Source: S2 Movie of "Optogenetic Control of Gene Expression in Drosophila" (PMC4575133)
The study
The authors build a split LexA transcription system for Drosophila, based on the plant proteins CRY2 and CIBN, meant to switch on chosen genes with blue light, and test it in cultured cells, embryos and adults.

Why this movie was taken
It tests the system with a calcium sensor as the target gene. The brain of an adult male (fru-Gal4 UAS-CIBN::LexA-mcherry-p65::CRY2 LexAOP-GCaMP3.0) was dissected and mounted anterior surface up in flowing saline. The text links the movie to males given about 24 h of blue light beforehand. The sensor GCaMP3.0 (brighter when calcium rises) is targeted to fruitless neurons. The cholinergic agonist carbamylcholine is perfused during imaging (for 60 s in the methods; 1 mM in the methods, 10 mM in the figure legend); its start is not marked in the two frames seen. Single panel, widefield fluorescence, 20X objective, shown in false colour without a colour key (probably purple low, green high). 120 frames, 1 s apart, about 120 s in total. No scale bar or clock seen.

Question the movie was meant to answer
Does GCaMP3.0 fluorescence in the brain change over the recording, and if so where and when?

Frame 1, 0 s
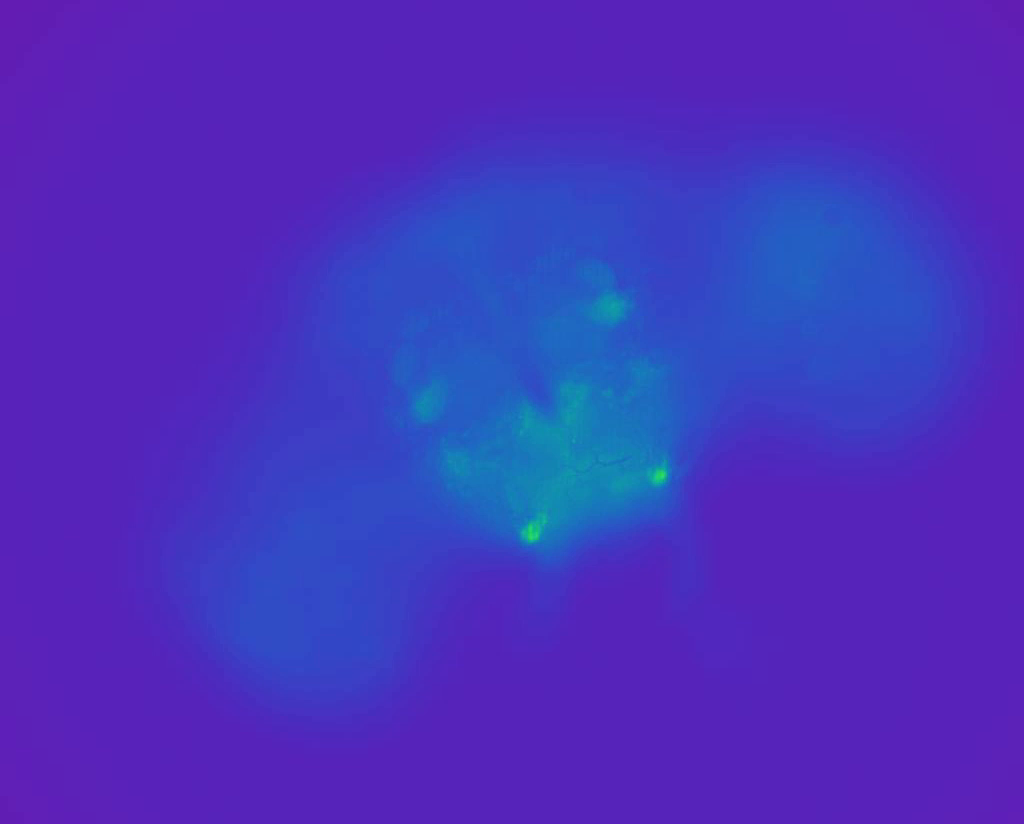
The fruitless neurons of this male brain, part of the circuitry for courtship, carry a light-gated gene switch. In these cells, fru-Gal4 drives two half-factors: CIBN fused to the DNA-binding LexA, and CRY2 fused to the p65 activation domain. Blue light makes CRY2 bind CIBN, bringing p65 to the LexA operator and starting GCaMP3.0 transcription. About a day of prior light would have let the sensor accumulate; the imaging light cannot add appreciable protein within two minutes.

Acetylcholine is the main fast excitatory transmitter in the fly brain. Carbamylcholine mimics it but resists cholinesterase, so it should depolarise neurons through nicotinic receptors, admit calcium, and brighten GCaMP, either directly or through excited partners.

At 0 s the sensor is already detectable, mostly in the central brain. Signal is strongest in two compact, paired foci at the ventral edge, probably cell clusters or nerve roots, with weaker signal in the neuropil around the midline cleft (probably the oesophageal opening) and in paired lateral patches, possibly antennal lobe glomeruli. The optic lobes show only a dim haze, partly out-of-focus light. This is a starting level: a bright spot could reflect more sensor or higher calcium, and only change over time can help separate them.

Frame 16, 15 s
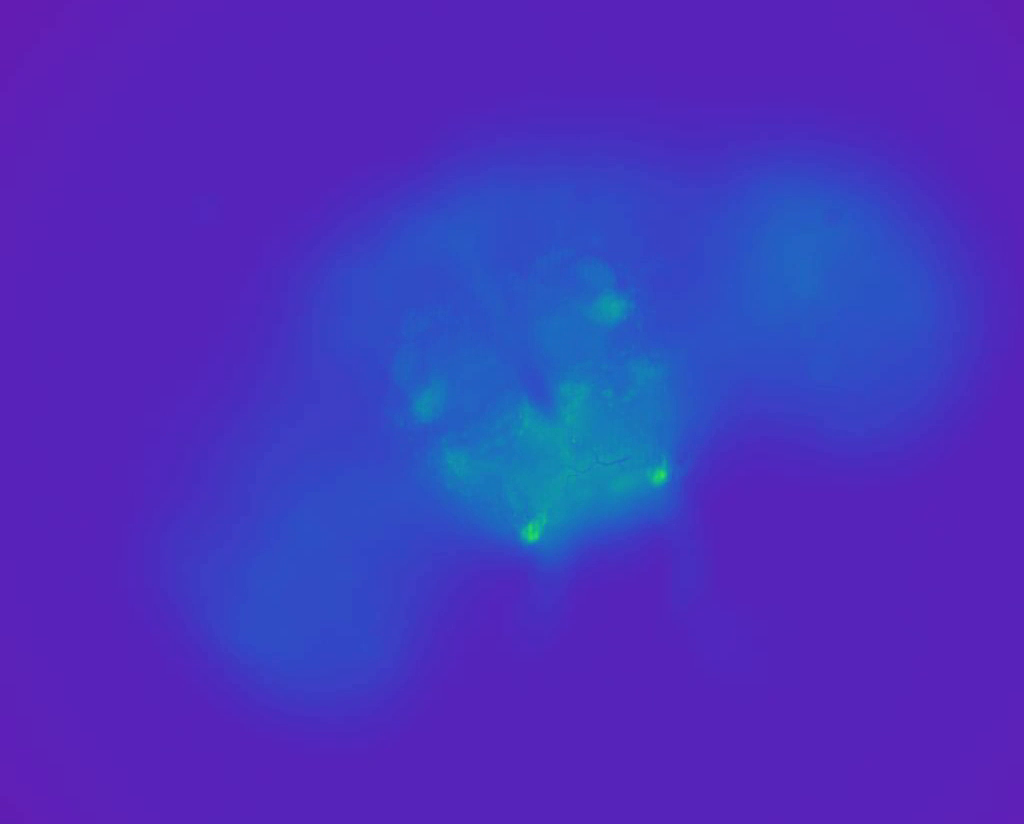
The fruitless neurons hold a steady calcium level through these first 15 s, as far as GCaMP3.0 can report it. The ventral foci, the neuropil around the midline cleft and the paired lateral patches keep the same brightness and the same ranking, and no region brightens by more than the small frame-to-frame flicker.

This makes a population-wide calcium rise unlikely so far. Most simply, carbamylcholine has not yet reached the tissue, either because perfusion has not started or because the drug is still mixing into the bath and diffusing into the brain; a weak response to drug already present cannot be excluded. The neurons need not be silent: brief, unsynchronised firing could be lost in 1 s sampling and out-of-focus light. The signal also shows no obvious fading, so bleaching is slight, and this stretch can serve as a provisional baseline for judging any later rise.

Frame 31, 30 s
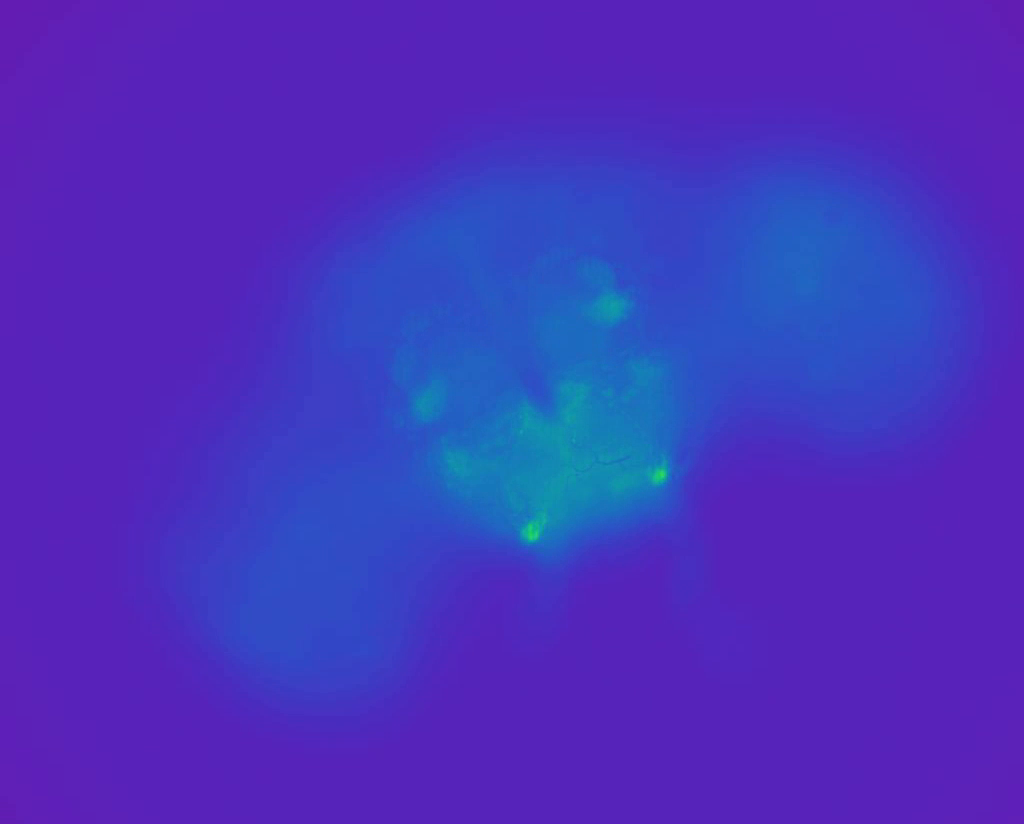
The fruitless neurons still hold their calcium near the starting level at 30 s. The neuropil around the midline cleft and the lateral patches keep their brightness, the ranking is unchanged, and no region shows a rise that builds or lasts beyond the frame-to-frame flicker.

GCaMP3.0 is known to respond within about a second to a large calcium rise, so the sensor's own speed cannot explain half a minute of flat signal. The delay, if there is one, more likely lies upstream: carbamylcholine may not have been applied yet, or may still be below an effective concentration in the tissue. Without a marked start, these cannot be told apart, and a response too small or too local for widefield imaging remains possible. The longer steady stretch strengthens the provisional baseline. Only the two ventral foci have faded, by a few per cent of display level since 0 s, which fits slight bleaching in the brightest spots or a small focus change; the rest shows no loss that could mimic or hide a later change.

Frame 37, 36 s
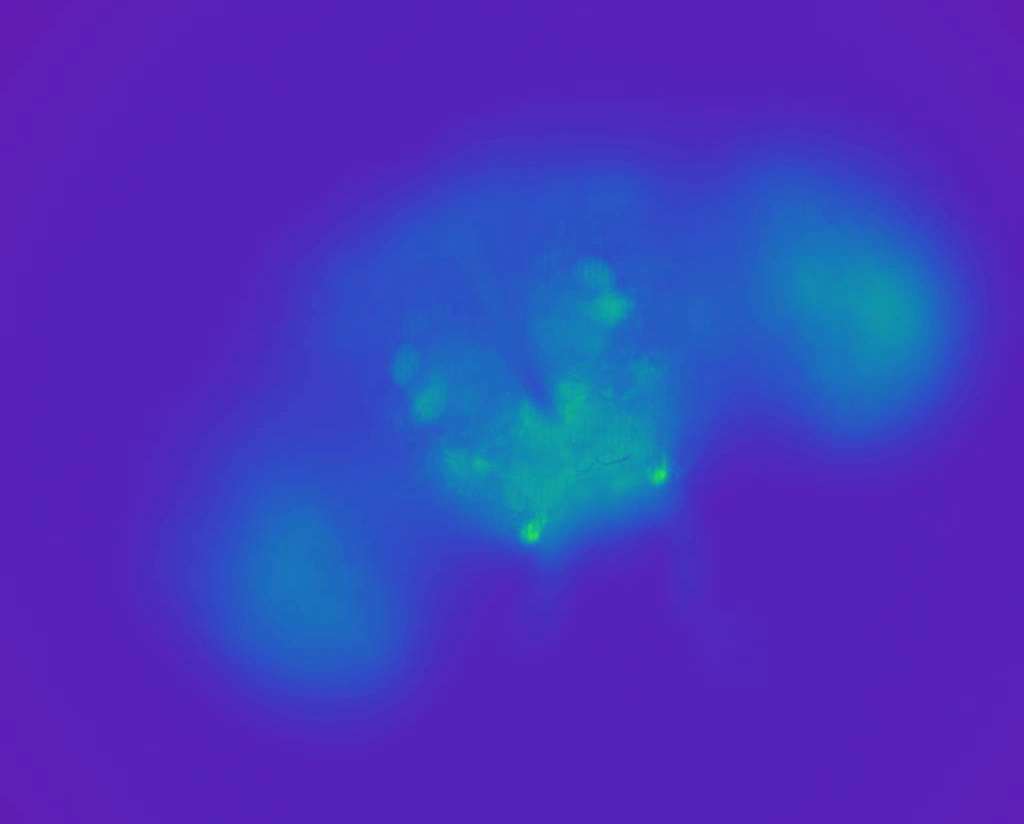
Calcium is now rising in the fruitless circuitry, most strongly in the optic lobes. Both lobes begin to brighten at about 33 s and climb faster through 36 s, one slightly ahead of the other. In the leading lobe the new peak lies more lateral than the resting haze, so the responding processes are probably not simply those that were brightest at rest. The midline neuropil and lateral patches rise more modestly, and a second, previously faint compartment becomes distinct in each lateral pair.

The ventral foci barely change, which argues against brighter illumination; their resting brightness probably reflects abundant sensor or autofluorescence rather than excitability. Seconds are too short for new GCaMP synthesis, so existing sensor is binding more calcium.

Arriving carbamylcholine is the likely trigger, depolarising neurons through nicotinic receptors and opening calcium channels. The optic-lobe lead could reflect drug access, receptor density or recruitment by cholinergic visual neurons; out-of-focus light prevents assigning it to particular cells.

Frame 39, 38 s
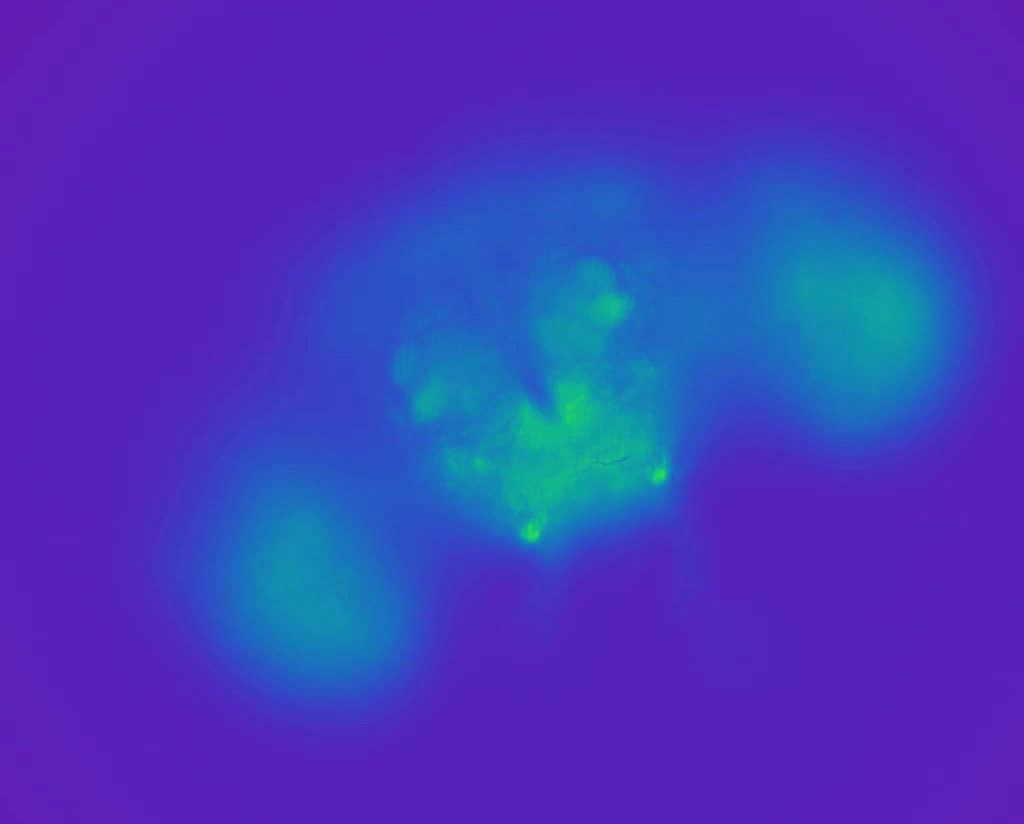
Calcium entry now spreads strongly into the central brain. Neuropil flanking and ventral to the midline cleft, probably including the subesophageal zone, climbs at an increasing pace through 37 and 38 s, most beside the cleft. Both optic lobes keep climbing, and the lagging lobe narrows the gap. The dorsal brain rises faintly.

The two compartments of each lateral patch differ. The one bright at rest rises steadily, but more slowly than the tissue medial to it. The second compartment stepped up at about 34–35 s, ahead of its surroundings, and has since slowed, almost to a standstill on one side, so it stands out less than at 36 s. If these are fruitless glomeruli, olfactory receptor axons, which in flies release acetylcholine, may contribute the early step, and the slower signal around them may come from central neurons; this is a guess. The ventral foci have hardly changed, so the rise still follows particular compartments.

The accelerating central rise fits carbamylcholine reaching effective levels there, with recurrent excitation possibly amplifying it. Direct and network-driven activation cannot be separated here.

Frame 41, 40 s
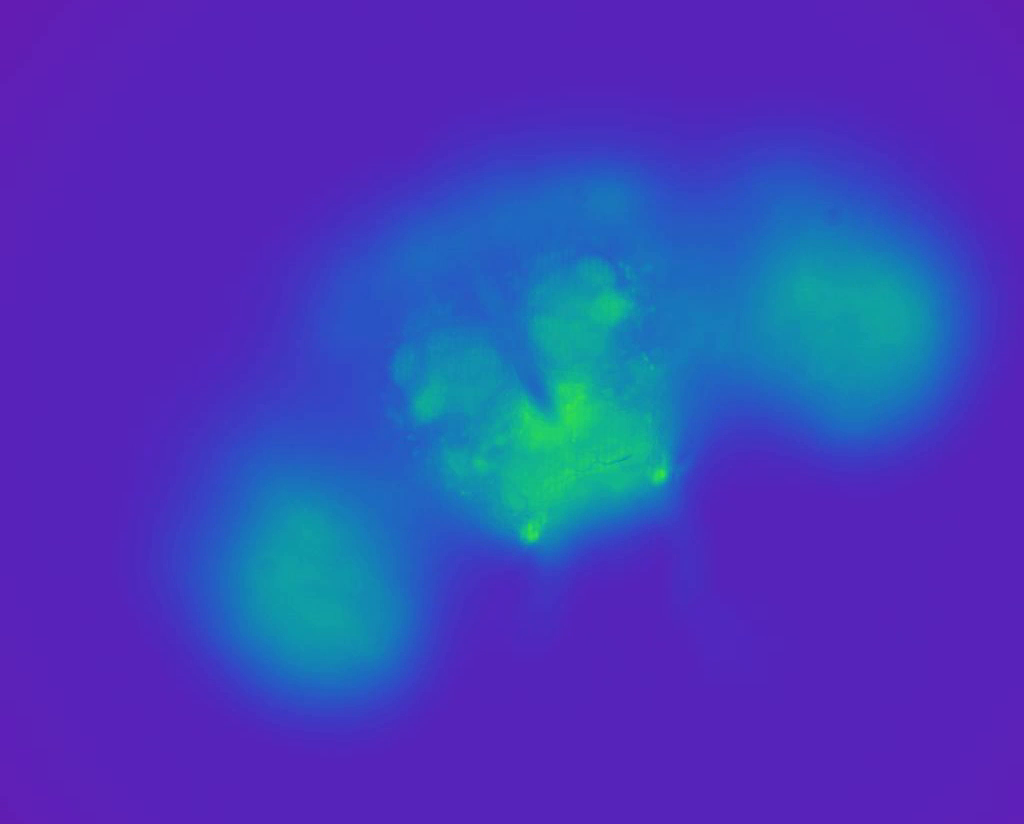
Calcium keeps climbing through the central brain while the rise in the first-responding optic lobe slows. The neuropil beside and ventral to the midline cleft brightens at both 39 and 40 s, and the tissue next to the cleft now nearly matches the ventral foci, which have themselves begun to brighten a little along with the glow around them. The tissue medial to the lateral patches rises too, and the dorsal brain, only faintly involved before, brightens clearly.

In the leading optic lobe the peak gains little, but signal spreads medially; the other lobe has almost caught up. The early difference between the lobes therefore looks mainly like timing, as unequal drug arrival would produce, rather than a lasting difference in excitability. The slowing could mean that calcium extrusion and channel or receptor inactivation are beginning to balance entry, or that the sensor or display is compressing the rise.

Fine puncta sharpen at the edge of the central neuropil, possibly small cell bodies filling with calcium, although a slight focus shift could also reveal them.

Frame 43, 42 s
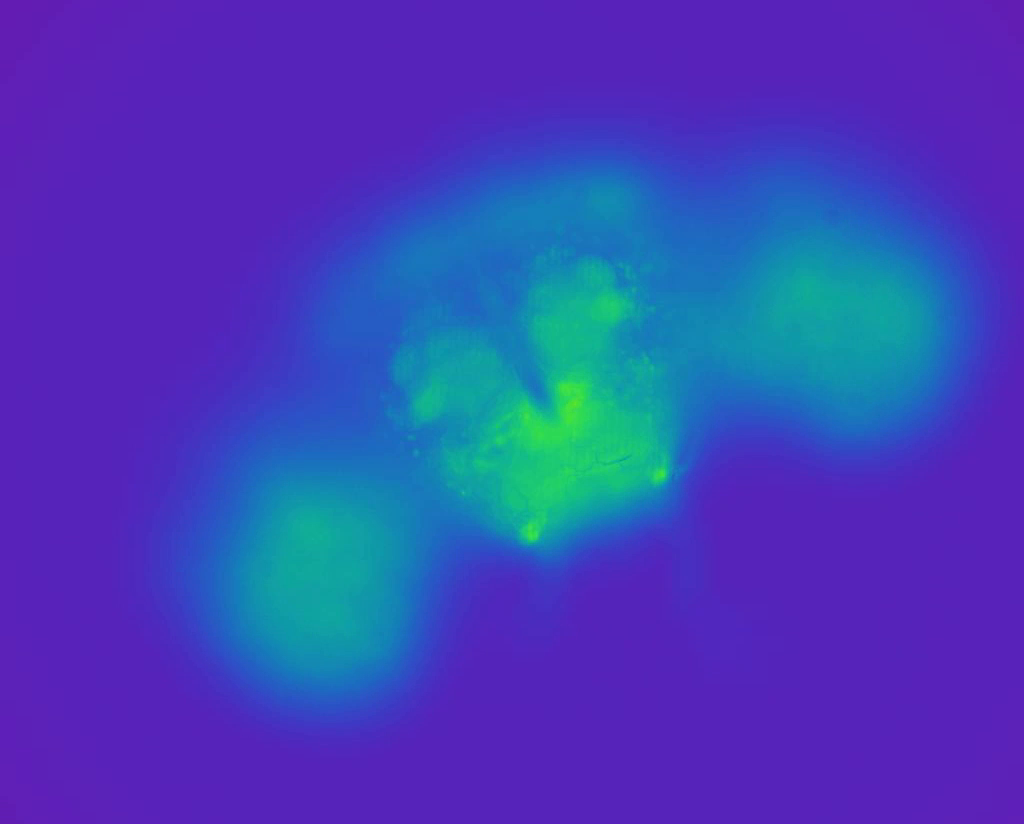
Calcium keeps rising in the central brain, while the optic lobes approach a plateau. The neuropil around and ventral to the midline cleft brightens at 41 and again at 42 s, and its brightest part, on one side of the cleft, now rivals the ventral foci. The foci brighten as well, roughly in step with the glow around them, so they may be lit by responding tissue nearby rather than responding themselves. The dorsal brain also strengthens into a broad band. In the optic lobes the peaks gain little, although signal still spreads at their margins. Regions thus seem to follow similar rises with different start times, as expected if carbamylcholine reaches them in turn, though local circuitry may shape each one.

More puncta emerge around the lateral patches and the central neuropil. Fly neurons keep their cell bodies in a rind outside the synaptic neuropil, so these are probably fruitless somata filling with calcium. The drug could act on them directly: isolated locust antennal lobe neurons raise calcium to carbachol through both nicotinic and muscarinic receptors (PMC8113283). Depolarisation could also spread from the neurites. The steady position of a fine dark crease in the ventral tissue argues against much movement, but a small focus change remains possible.

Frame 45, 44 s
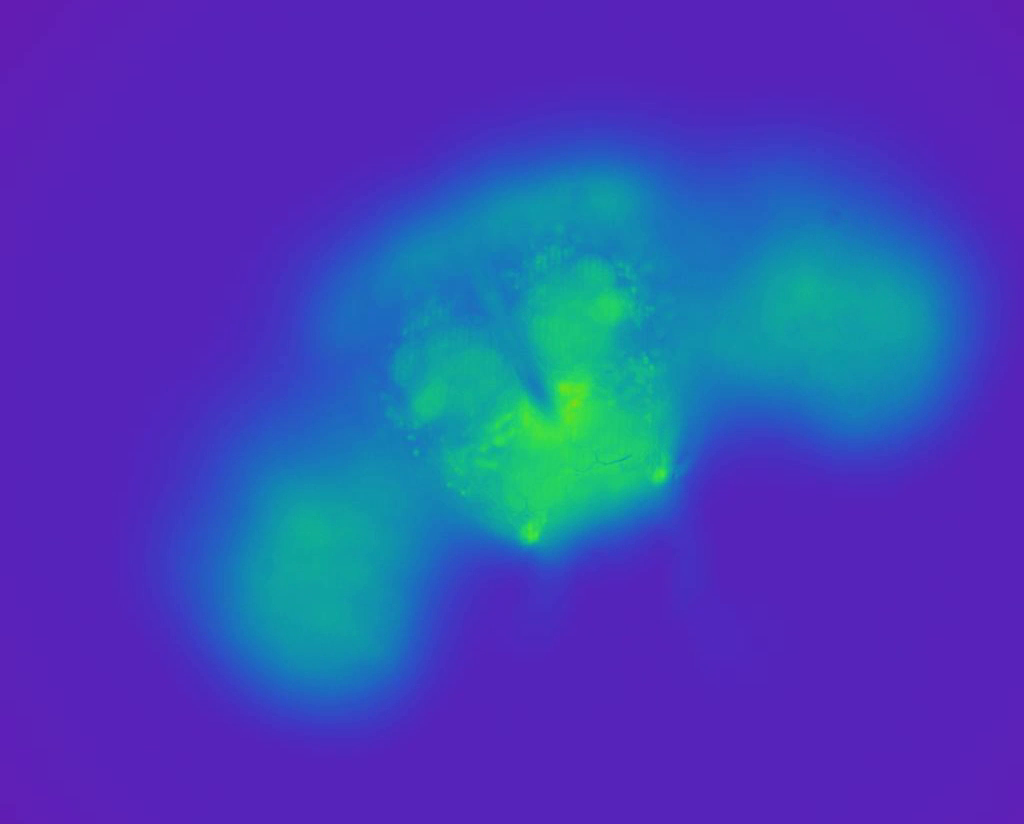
Calcium is still climbing in the central brain, while the optic lobes have largely levelled off. Neuropil beside the midline cleft rises at both 43 and 44 s and now outshines the ventral foci, most clearly on the side that was already leading, even though the foci continue to brighten with the tissue around them. The dorsal band also strengthens at each step, so it is still in its rising phase.

The optic-lobe peaks stay well below the central signal, which makes a display ceiling, raised at 40 s, an unlikely cause of their plateau. Calcium removal or receptor desensitisation may be balancing entry; sensor saturation also remains possible, because a region with less GCaMP would saturate at a lower brightness.

More puncta stand out dorsal to the lateral patches and along the central margin. Their appearance in several places while neighbouring structures hold position favours somata of the cortical rind filling with calcium, though individual cells cannot be confirmed here.

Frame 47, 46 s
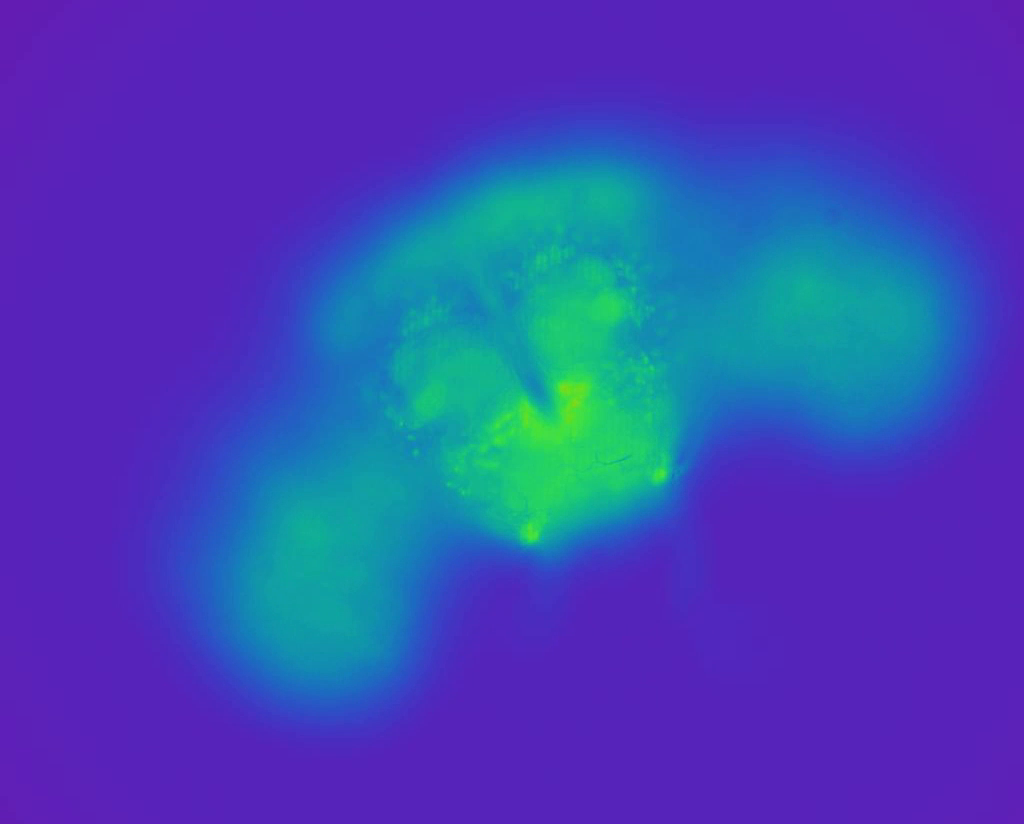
Calcium entry is now strongest in the dorsal brain, while the central neuropil nears a plateau. The dorsal band brightens at both 45 and 46 s and extends laterally along the margin on its weaker side. Its blur places it away from the focal plane, probably deeper in the protocerebrum, where fruitless neurons include P1 courtship neurons and mushroom-body Kenyon cells. A longer diffusion path for carbamylcholine could explain its lag; relay from the ventral brain is also possible, since many fly pathways into this region are cholinergic.

Beside the midline cleft, the leading side gains little and the other flank narrows the gap, again more like a difference in timing than in excitability. The optic-lobe peaks nearly hold while signal spreads into the tissue joining them to the central brain, so processes there may now be responding, although scattered light contributes. Somata-like puncta also become clearer dorsal to the weaker lateral patch. Recovery has not begun in the central or dorsal brain; only the lateral part of the leading optic lobe, the first tissue to respond, sits a shade below its maximum of about 42 s.

